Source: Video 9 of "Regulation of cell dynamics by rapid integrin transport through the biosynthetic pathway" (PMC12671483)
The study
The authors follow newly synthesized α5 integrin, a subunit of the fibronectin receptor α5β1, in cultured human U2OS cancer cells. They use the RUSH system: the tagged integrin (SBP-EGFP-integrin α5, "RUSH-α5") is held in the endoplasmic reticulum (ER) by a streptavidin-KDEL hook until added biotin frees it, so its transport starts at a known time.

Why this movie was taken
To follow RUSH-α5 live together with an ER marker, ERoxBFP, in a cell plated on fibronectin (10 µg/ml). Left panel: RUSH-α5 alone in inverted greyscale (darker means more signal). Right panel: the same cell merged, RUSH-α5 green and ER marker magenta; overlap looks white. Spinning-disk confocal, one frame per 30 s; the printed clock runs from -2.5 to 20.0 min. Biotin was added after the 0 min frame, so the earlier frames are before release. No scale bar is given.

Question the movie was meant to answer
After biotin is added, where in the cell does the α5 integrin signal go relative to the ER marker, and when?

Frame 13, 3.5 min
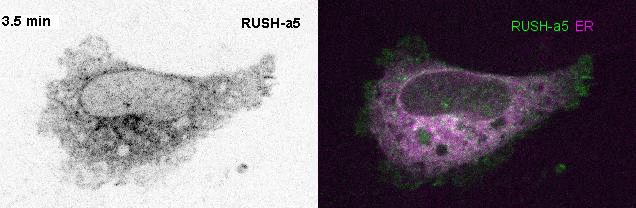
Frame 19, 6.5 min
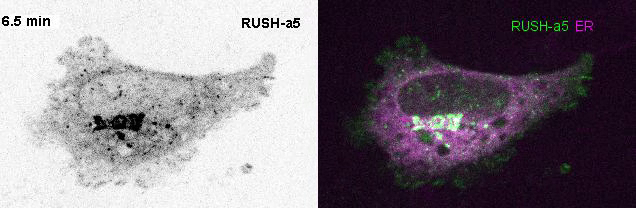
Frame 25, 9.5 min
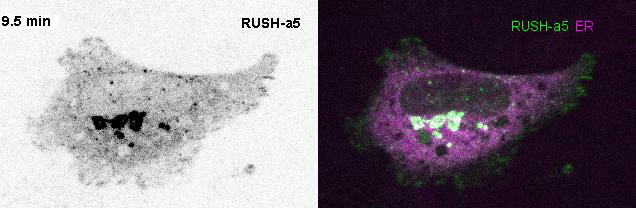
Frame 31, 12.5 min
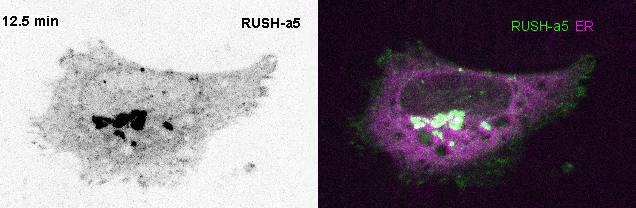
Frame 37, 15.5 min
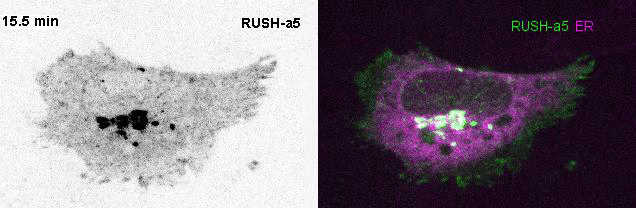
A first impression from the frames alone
Radial α5 streaks at the convex edge become clear while the Golgi-like ribbon is still loading. Seen: short radial RUSH-α5 streaks with little ERoxBFP are distinct along the widened convex edge by about 5 to 7.5 min. The margin haze rises only from about 13.5 min. Known: conventional ER-Golgi-surface transit usually takes longer than 5 to 7 min. Inference: the simplest explanation is leaked surface α5 clustering into new adhesions as the edge spreads. A small early fraction could instead reach the edge without passing through the ribbon, for example by Golgi bypass or from peripheral exit sites. The flat mean margin signal argues against a large early delivery, but would not exclude a small one confined to adhesions.

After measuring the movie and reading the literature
Early integrin streaks at one cell's edge
In the one cell filmed, short integrin streaks along one edge brighten within 3 to 8 minutes of release, but some were there before release and the movie cannot tell surface integrin gathering into adhesions from a small early delivery.

The tests that would decide the cause could not be run: a no-biotin cell with matched spreading, an adhesion marker in this cell, and surface anti-GFP at 3-8 min. What follows is one cell and one edge.

Newly released integrin should fill the Golgi before it reaches the cell edge, so α5 streaks at the edge at 5 min invite the idea of a shortcut. The brightening is real. Streak signal above its surroundings rises about threefold from 2.5 to 7.5 min, survives temporal medians, and is zero in a blank area, while the juxtanuclear ribbon is still filling. The margin haze rises from about 13 min, as the first reader said.

The streaks are not all new. Of 13 convex-edge tracks starting by 7 min, 5 start before biotin and 4 at 2-3 min. Three of 4 followed convex streaks brighten by 8-10 min; one rises and returns. None of 2 tip streaks gains after release, so that half of the observation fails. Simple peak counts show no clean increase: the claim holds for brightness, not number.

The simplest reading is surface α5 gathering into adhesions after the edge widened. With the middle ER cut-off, total margin signal is flat from 0.5 to 12 min while the streak share grows from 2% to 5%. The paper's flow histograms are consistent with some surface α5 without biotin.

Several measurements go against it. Streak excess is flat before 2.5 min and steepens as puncta leave the ER. Signal beside the streaks falls in only 1 of 4. A fixed strip and a stricter ER cut-off show small early rises. Bleaching of perhaps 20% could hide a delivery of the size needed, about 3% of the margin signal. I therefore lower the leaked pool to about 60% and raise early delivery to about 30%.

None of 5 other movies shows clear brightening before about 12 min, though none has a comparable edge.

The nearest paper is the source itself. It proposes Golgi bypass, cites this video for puncta near adhesions, shows Golgicide A-insensitive recruitment at 15 min, and plots a small adhesion gain at 5 min that a PDZ-motif deletion lacks. Fig. 4A crops another protrusion of this cell. I did not find the leaked pool discussed as an alternative in the passages read. What is left is a modest caution: early streak brightening in a spreading cell need not mean delivery.

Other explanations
(a) Small early delivery into adhesions, Golgi bypass or fast transit: about 30% as main cause, raised; likelier still as a minor contributor. For: onset near the puncta burst, fixed-strip rise, no depletion beside streaks; Fig. 5F at 5 min (P=0.003) and Golgicide A-insensitive gain at 15 min. Against: 4 of 13 early tracks cross threshold at 2-3 min, 0 of 2 tip streaks gain, 0 of 5 other movies show it. Route untested here.
(b) Focus or tilt change as the edge flattens: about 8%. For: tip1 rose as tip2 fell around biotin addition; medium is exchanged then. Against: sustained convex gain without the same tip change.
(c) Noise, saturation or moving puncta: about 2%. Blank area 0; effect survives temporal medians. Some inner-skirt puncta enter the 3-frame counts and tracks.
(d) Lower ER haze revealing fixed streaks: minor contributor. Cytoplasm falls 121 -> 95 by 8 min, but core brightness before subtraction rises in 3 of 4 streaks from pre-biotin to 8-10 min, e.g. 44 -> 72; the fourth falls 63 -> 59.

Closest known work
Nearest, opened: PMC12671483 (source). Same cell and construct; it proposes Golgi-bypass delivery to adhesions and plots adhesion gain from 5 min. Left as new: only a description of the convex-edge streaks in this one cell and the caution about a pre-existing pool.
PMC6605799 (Fourriere 2019; passages opened): RUSH cargoes exocytosed at hotspots next to focal adhesions; ColX reaches the Golgi within 10 min. Differs: post-Golgi RAB6 route, other cargoes.
Abstracts only: PMC6070338 and PMC9061791 (carriers and localised secretion at adhesions); PMC5220342 (GRASP-mediated Golgi-bypass of CFTR).

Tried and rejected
1. Misplaced ribbon and nucleus boxes; replaced by a segmented ribbon box.
2. Skirt peak counts showed no clean rise: 11 and 8 before biotin, 6, 5, then 13, 11, 13, 10, 9, 10, 11 to 13.5 min. They go against "more streaks" as a count; the claim is kept only for brightness.
3. Flat edge total as proof of no delivery: rejected, because it depends on the mask (fixed strip and stricter cut-off rise) and on bleaching.
4. Puncta as the streak signal: rejected by temporal medians.
5. Uniform focus change: rejected, the tip does not share the rise.
6. Debris as drift reference: it moves about 20 px, used only as a rough bleach proxy.
7. Upper-left protrusion: transient excess at 5.5-6.5 min (1.5k -> 2.4k -> 1.4k), fitting the paper's transient puncta.

